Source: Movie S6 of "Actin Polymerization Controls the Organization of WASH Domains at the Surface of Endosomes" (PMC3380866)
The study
The WASH complex sits on endosomes and activates the Arp2/3 complex, which builds branched actin networks there. The authors use quantitative microscopy in mouse 3T3 cells to ask what actin polymerization does to WASH on the endosome surface.

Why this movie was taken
To follow WASH on single endosomes in live cells from the moment an actin drug is added. The cells stably express GFP-WASH (green) and transiently express mCherry-Rab5Q79L (red), an active Rab5 mutant that enlarges endosomes and labels them. They were first treated with 10 µM nocodazole for 1 h, which depolymerizes microtubules and scatters endosomes. Latrunculin A (0.2 µM), which prevents actin polymerization, was added at the beginning of the movie. The two panels are two separate examples. Each frame is a maximum projection of 12 spinning disk confocal planes 0.4 µm apart, taken every 30 s; the printed clock runs from 0 to 12 min. Scale bar 2 µm.

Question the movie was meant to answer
What happens, if anything, to the distribution of GFP-WASH on the surface of enlarged endosomes over time after Latrunculin A is added?

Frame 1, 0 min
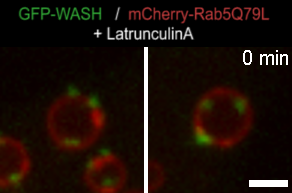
These cells carry early endosomes swollen by Rab5Q79L, a mutant locked in its GTP-bound, active state that drives excess endosome fusion. The resulting vesicles are about 2-3 µm across, large enough to map proteins on their surface. The WASH complex docks on such membranes and activates Arp2/3, which nucleates branched actin; in other work this actin helps shape and release the tubules that carry sorted cargo away. Latrunculin A binds actin monomers, so existing networks should run down as filaments turn over without replacement. The test is whether WASH placement depends on the actin it generates: its patches could persist, detach, spread, or move and merge. With microtubules already depolymerized, microtubule-based transport should contribute little.

At drug addition, WASH is confined to a few separate patches, about three on each of the two large endosomes, with bare membrane between them. Patches that appear inside the Rab5 outline probably lie on the upper or lower surface, since the image is a projection. Rab5Q79L lines the whole membrane but is also uneven, and its richest stretch on one endosome sits beside a WASH patch rather than under it, suggesting distinct membrane domains. Actin is unlabelled, so its presence at these patches is inferred.

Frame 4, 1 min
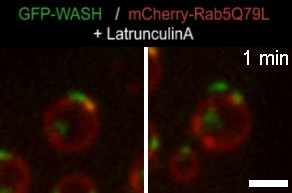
WASH domains are already mobile on the endosome surface, and on one endosome two of them appear to have merged. Its two neighbouring upper patches drew together within about half a minute, then became a single brighter patch, while the third patch stayed separate. That takes this endosome from three patches to two, with no sign of WASH spreading over the bare membrane. Overlap in the projection could mimic fusion, so the merger needs to persist.

The other endosome still carries three patches, but they and the Rab5-rich stretches have shifted, so the whole vesicle may be rotating as well as its domains sliding. Individual patches cannot be followed reliably at this sampling.

Probably, loss of actin is removing a barrier or tether that kept WASH domains apart, letting them diffuse, collide and coalesce; a chance encounter remains possible this early. WASH now partly overlaps the Rab5-rich stretch beside it, which weakens the earlier suggestion of distinct domains.

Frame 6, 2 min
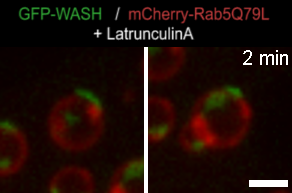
WASH domains are coalescing on the second endosome too, which makes a chance encounter on the first less likely. Its three patches have become two neighbouring domains, a compact bright one on the rim and a broader, dimmer one beside it, probably face-on. Which patches joined is uncertain because the vesicle also seems to turn. On the first endosome the merger has held: the joined patch now forms a continuous crescent along the membrane, while the smaller patch remains separate. The crescent's greater length could reflect rotation into profile as well as added WASH. WASH stays clustered in both, so losing actin probably frees whole domains to move rather than dispersing their contents.

The crescent now lies mostly beside the Rab5-rich stretch, so the overlap at 1 min does not argue strongly against distinct domains.

A smaller endosome, about 1.3 µm across, has met the second one, and Rab5Q79L is brightest where they touch. Active Rab5 recruits tethers, so this is probably docking; two closely apposed membranes would also look brighter, but planes that merely overlap would not add up in a maximum projection. Both outlines can still be followed, so fusion is not established.

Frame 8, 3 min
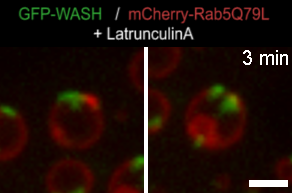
WASH on the first endosome now appears gathered into one domain. Its last separate patch approached the crescent, touched its inner edge, and now forms a lobe continuous with it, taking the endosome from three patches to one in 3 min. The rest of the membrane remains bare, so WASH is still coalescing rather than dispersing. The Rab5-rich stretch stays beside the combined domain, which favours neighbouring but distinct membrane regions.

The second endosome shows that contact need not mean fusion of WASH domains. Its two domains briefly looked continuous, then separated again, one on the rim and a broader one overlapping Rab5-rich membrane. They may have touched without mixing, or only overlapped in projection; the first endosome's new join needs the same caution.

The smaller endosome now lies largely over or under the larger one, keeping its rounded form and WASH patch. Its strong, disc-like Rab5Q79L signal is probably a Rab5-rich contact seen nearly face-on, because a maximum projection keeps the brightest plane and does not add the two vesicles together. Whether their lumens have joined is not yet clear.

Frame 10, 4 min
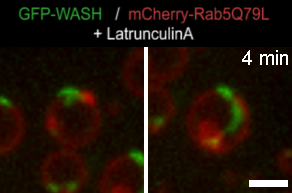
WASH on the second endosome has now joined into one long domain. The two patches that met and parted earlier became continuous within about half a minute and remained so, forming a crescent over roughly a quarter or more of the outline. The crescent is longer than either patch was, but it keeps sharp edges with bare membrane beyond, which fits end-to-end joining better than dispersal. Rotation bringing a domain into view could add to its length. Rab5-rich membrane now runs alongside its outer edge, again suggesting neighbouring regions.

The first endosome's combined domain has persisted, supporting a real merger. However, a faint WASH signal now accompanies the Rab5-rich stretch on its opposite side, so "one domain" at 3 min was probably too absolute; a small patch may have rotated into view or be newly forming.

The second endosome is also enlarging: its diameter rose from about 2.6 µm at 2 min to 2.8 µm, while the first endosome stayed the same size. The smaller endosome is losing its rounded outline over the same minutes. General swelling after the drug would not pick out one vesicle, so the smaller endosome is probably passing its contents and membrane into the larger one. Its WASH patch still sits apart from the crescent, so any fusion has not yet brought their WASH domains together.

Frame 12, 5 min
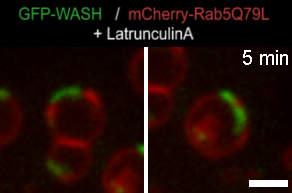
Endosomes are now docking with each other, while WASH on each large endosome stays gathered in one main domain. Within about half a minute, the first endosome pressed against its smaller neighbour, about 2 µm across, and a flat, Rab5Q79L-rich interface formed and persisted. Active Rab5 is known to recruit tethers such as EEA1, so Rab5 and its effectors probably concentrate where the membranes adhere. Two apposed membranes would roughly double the signal, but the interface is about three times as bright as the free rim, so some real enrichment is likely. WASH is not detectable there. Both outlines remain, yet the first endosome, steady at about 2.45 µm until now, has begun to widen, to about 2.6 µm. That hints at early transfer of contents through a small pore, though the change is still small.

The first endosome's inner lobe has been drawn into one smooth crescent between two Rab5-rich stretches, strengthening the merger. On its docked neighbour, two WASH patches became one, a further probable coalescence. The second endosome's crescent persists, lying closer to the rim, probably through rotation.

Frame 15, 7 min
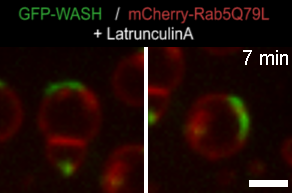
WASH domains remain consolidated and are not dispersing. Both large endosomes keep a single main crescent with bare membrane beyond it, and on the second the crescent now follows the rim smoothly, as expected if it turned into profile. The smaller endosome's WASH patch has shifted toward the opposite rim with its Rab5-rich membrane and stays separate from the crescent. The second endosome has stopped growing, at about 2.85 µm, so most of any transfer from the smaller endosome is probably over.

The clearest change is that the first endosome's docked neighbour is shrinking while the first endosome grows. The neighbour's depth from contact to far pole fell from about 1.75 to 1.35 µm in 1.5 min, and the first endosome widened from about 2.6 to 2.8 µm. The Rab5Q79L-rich interface persists, straight and without WASH, so contents are probably flowing through a pore too small to see. This resembles the "bridge fusion" described for giant endosomes made by active Rab5, in which one vesicle slowly empties into another (PMC11498936). The neighbour's WASH became compact and brighter at its tapered far pole, as expected of a vesicle losing volume between a fixed contact and a persistent WASH domain. Rotation may contribute, and a residual tether at the pole is only a guess.

On the first endosome, Rab5-rich membrane now partly underlies the crescent, so their separation is incomplete.

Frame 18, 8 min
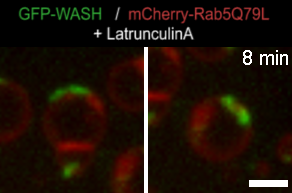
WASH coalescence has reached a plateau: both large endosomes keep their main domain, with no new merger of domains and no dispersal. On the first endosome, the crescent keeps roughly its length, and Rab5-rich membrane continues from its end, again suggesting adjoining regions. The second endosome's crescent became straighter and shorter, with Rab5Q79L signal between two brighter WASH ends. It probably turned partly face-on, though local flattening is possible.

The smaller endosome's WASH patch faded beside a broad Rab5-rich region along the second endosome's wall. No separate vesicle bulges there even though the region now lies near the profile, which favours completed fusion that left a Rab5-rich patch behind. Rotation and bleaching could also explain the fading, and the noisier background makes small brightness changes unreliable.

The docked interface persists and its smaller partner keeps emptying, now about 1.2 µm deep, so the exchange with the first endosome is slow and takes minutes. The partner's WASH patch is elongated again, so part of its compaction at 7 min was orientation, but the shrinking has not reversed. WASH is retained at the partner's far pole while its volume falls, so its domain is not swept across the contact with the contents.

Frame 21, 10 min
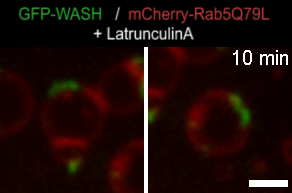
WASH remains consolidated 10 min after latrunculin, so losing actin regrouped the domains without dispersing them. The second endosome's crescent filled in again between its two ends and follows the rim, so its straightening at 8 min was mostly orientation. Faint WASH spots remain on its opposite side, where the smaller endosome had joined, so coalescence is not complete there. WASH dimmed abruptly everywhere in the last half minute while the background also darkened, so this is probably not WASH leaving the membrane.

The new event is contact between the first endosome and another large neighbour, which drew closer and met its Rab5-rich stretch beside the crescent. That stretch existed before contact, so Rab5-rich membrane may mark where docking starts, as well as build up there. Both outlines remain at this new contact, with no sign yet of transfer.

At the older interface, Rab5Q79L persists without WASH while the smaller partner continues to drain: it is only about 1 µm deep, roughly half its depth on docking, and the first endosome has reached about 2.9 µm. The partner's WASH again sits compactly at its tapered far pole.

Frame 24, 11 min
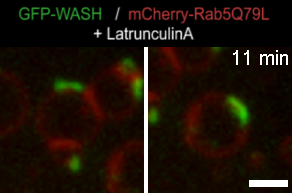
The first endosome is docking more extensively with its new large neighbour, while WASH stays out of the contact. The neighbour moved in, and the broad Rab5-rich stretch between them became a thinner, longer, straighter interface, mostly in the last half minute. Tethers recruited by active Rab5 probably zip the membranes together from the first touch, though the interface turning edge-on could explain the thinning. No opening appears, so fusion is still not seen. The first endosome's WASH crescent stops at the edge of the interface, as if crowded out by adhesion or held in its own domain.

The neighbour shows that coalescence is incomplete: as it comes into view, it carries two WASH patches with Rab5-rich membrane between them, away from the contact.

Both large endosomes keep one main WASH domain. WASH brightness recovered within half a minute, supporting the view that the dimming at 10 min was an imaging effect. The faint spots opposite the second endosome's crescent are now hard to distinguish from noise, so their merger cannot be claimed.

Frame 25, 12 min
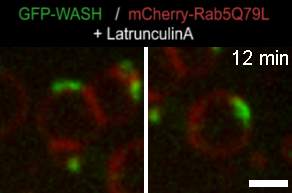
WASH ends the 12 min in consolidated domains: each large endosome still has one main crescent, with most of its membrane bare. The second endosome's crescent became shorter and broader toward the interior, as expected if it tilted partly face-on. Both crescents, however, now span only about 50-60° of the outline, less than a few minutes ago, so each domain may also be rounding up into a compact cap. A faint WASH spot recurs in the second's opposite, Rab5-rich wall, so a small unmerged remnant is possible.

The new docking contact has matured into a longer, straight Rab5Q79L-rich interface without WASH. Adhesion is probably still spreading, and the flatness suggests similar pressure in the two vesicles; transfer between them is not established. The older partner has shrunk to a small cone about 0.9 µm deep, still capped by WASH, beside a first endosome about 3 µm wide, which supports slow emptying through the contact. The new neighbour keeps two patches, so meeting and merging is not guaranteed within this time.

Overall, domains moved and joined mostly in the first 4-5 min, then persisted. WASH clustering therefore probably does not need continued actin assembly, whereas branched actin may normally hold domains apart, as reviewed in PMC8047104. Membrane line tension or WASH self-association could favour merging, but that is a guess; actin is unlabelled and this movie has no untreated comparison.

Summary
WASH docks on early endosomes and activates Arp2/3, which builds branched actin there. Rab5Q79L enlarges these endosomes, so WASH domains can be mapped on their surface while latrunculin A runs the actin down. At 0 min, each of the two large endosomes carried about three separate WASH patches. On the first, two patches merged by 1 min and the third joined by 3 min, giving one smooth crescent by 5 min. On the second, patches met, parted at 3 min, then joined into a crescent at about 4 min. From then to 12 min these main domains persisted with mostly bare membrane beyond them; late shortening of both crescents could be rotation or rounding up. Small remnants stayed possible on the second endosome. Meanwhile, the second endosome met a small one at 2 min and grew from about 2.6 to 2.85 µm by 5 min as that vesicle lost its outline. The first docked with a smaller neighbour by 5 min through a flat Rab5Q79L-rich interface, then grew from about 2.45 to nearly 3 µm while the neighbour shrank to half its depth or less. Both are probably slow fusions. A larger neighbour docked with the first from 10 min, without visible fusion. Probably, actin normally keeps WASH domains apart, and its loss lets them slide, collide and coalesce.

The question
After latrunculin A, GFP-WASH was redistributed rather than dispersed: several small domains coalesced into fewer, larger ones, mostly within 4-5 min. Compare 0 min (about three patches per endosome) with 3 and 5 min (mergers), then 10 and 12 min (persistence). The movie answers the descriptive question clearly for these two endosomes, but the cause only partly. It has no untreated comparison, actin is unlabelled, and rotation in projection can mimic merging. The study's companion movies help: a carrier-treated endosome keeps four separate patches where a latrunculin-treated one has a single crescent, and bleached WASH recovers largely within about 2 min without latrunculin but hardly at all with it. Existing WASH domains therefore probably merge by moving, with little exchange. The two panels are overlapping views of one field, so they are neighbouring endosomes, probably in the same cell. Coalescence was also not universal: a neighbour still had two patches at 12 min.

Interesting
First, the first endosome's docked partner shrank in depth from about 1.95 to 0.9 µm (5-12 min) while the first endosome, steady before docking, grew. This fits bridge fusion, in which one giant endosome slowly empties into another; in mouse visceral endoderm, blocking actin slows fusion and favours this mode (PMC11498936). I am fairly confident of the size changes; the pore is inferred, and tilt could exaggerate the shrinking. Image a fluid-phase dye for content transfer, with and without latrunculin, then after washout.

Second, Rab5Q79L concentrates at flat docking interfaces that lack detectable WASH (5-12 min), about three times as bright as the free rim. Rab5 effectors may accumulate there and exclude WASH. Two apposed membranes account for only part of this; the mechanism is a guess. Loss of actin may itself help vesicles meet, since in HeLa cells latrunculin made early endosomes larger and fewer (PMC8654373). Compare a neutral membrane dye, image EEA1, and deplete tethers.

Third, WASH and Rab5-rich membrane often lie side by side, and the docked partner keeps its WASH at the far pole even as it empties (7-12 min). WASH may occupy a distinct membrane domain that does not flow across the contact. In other work WASH and HRS also occupy adjacent domains on Rab5Q79L endosomes (PMC6028553). I am moderately sure of the segregation, with some overlap seen; what holds WASH at the pole is unknown. Use three-dimensional super-resolution imaging with lipid and actin probes, and photoactivate WASH at the pole to see whether it crosses.

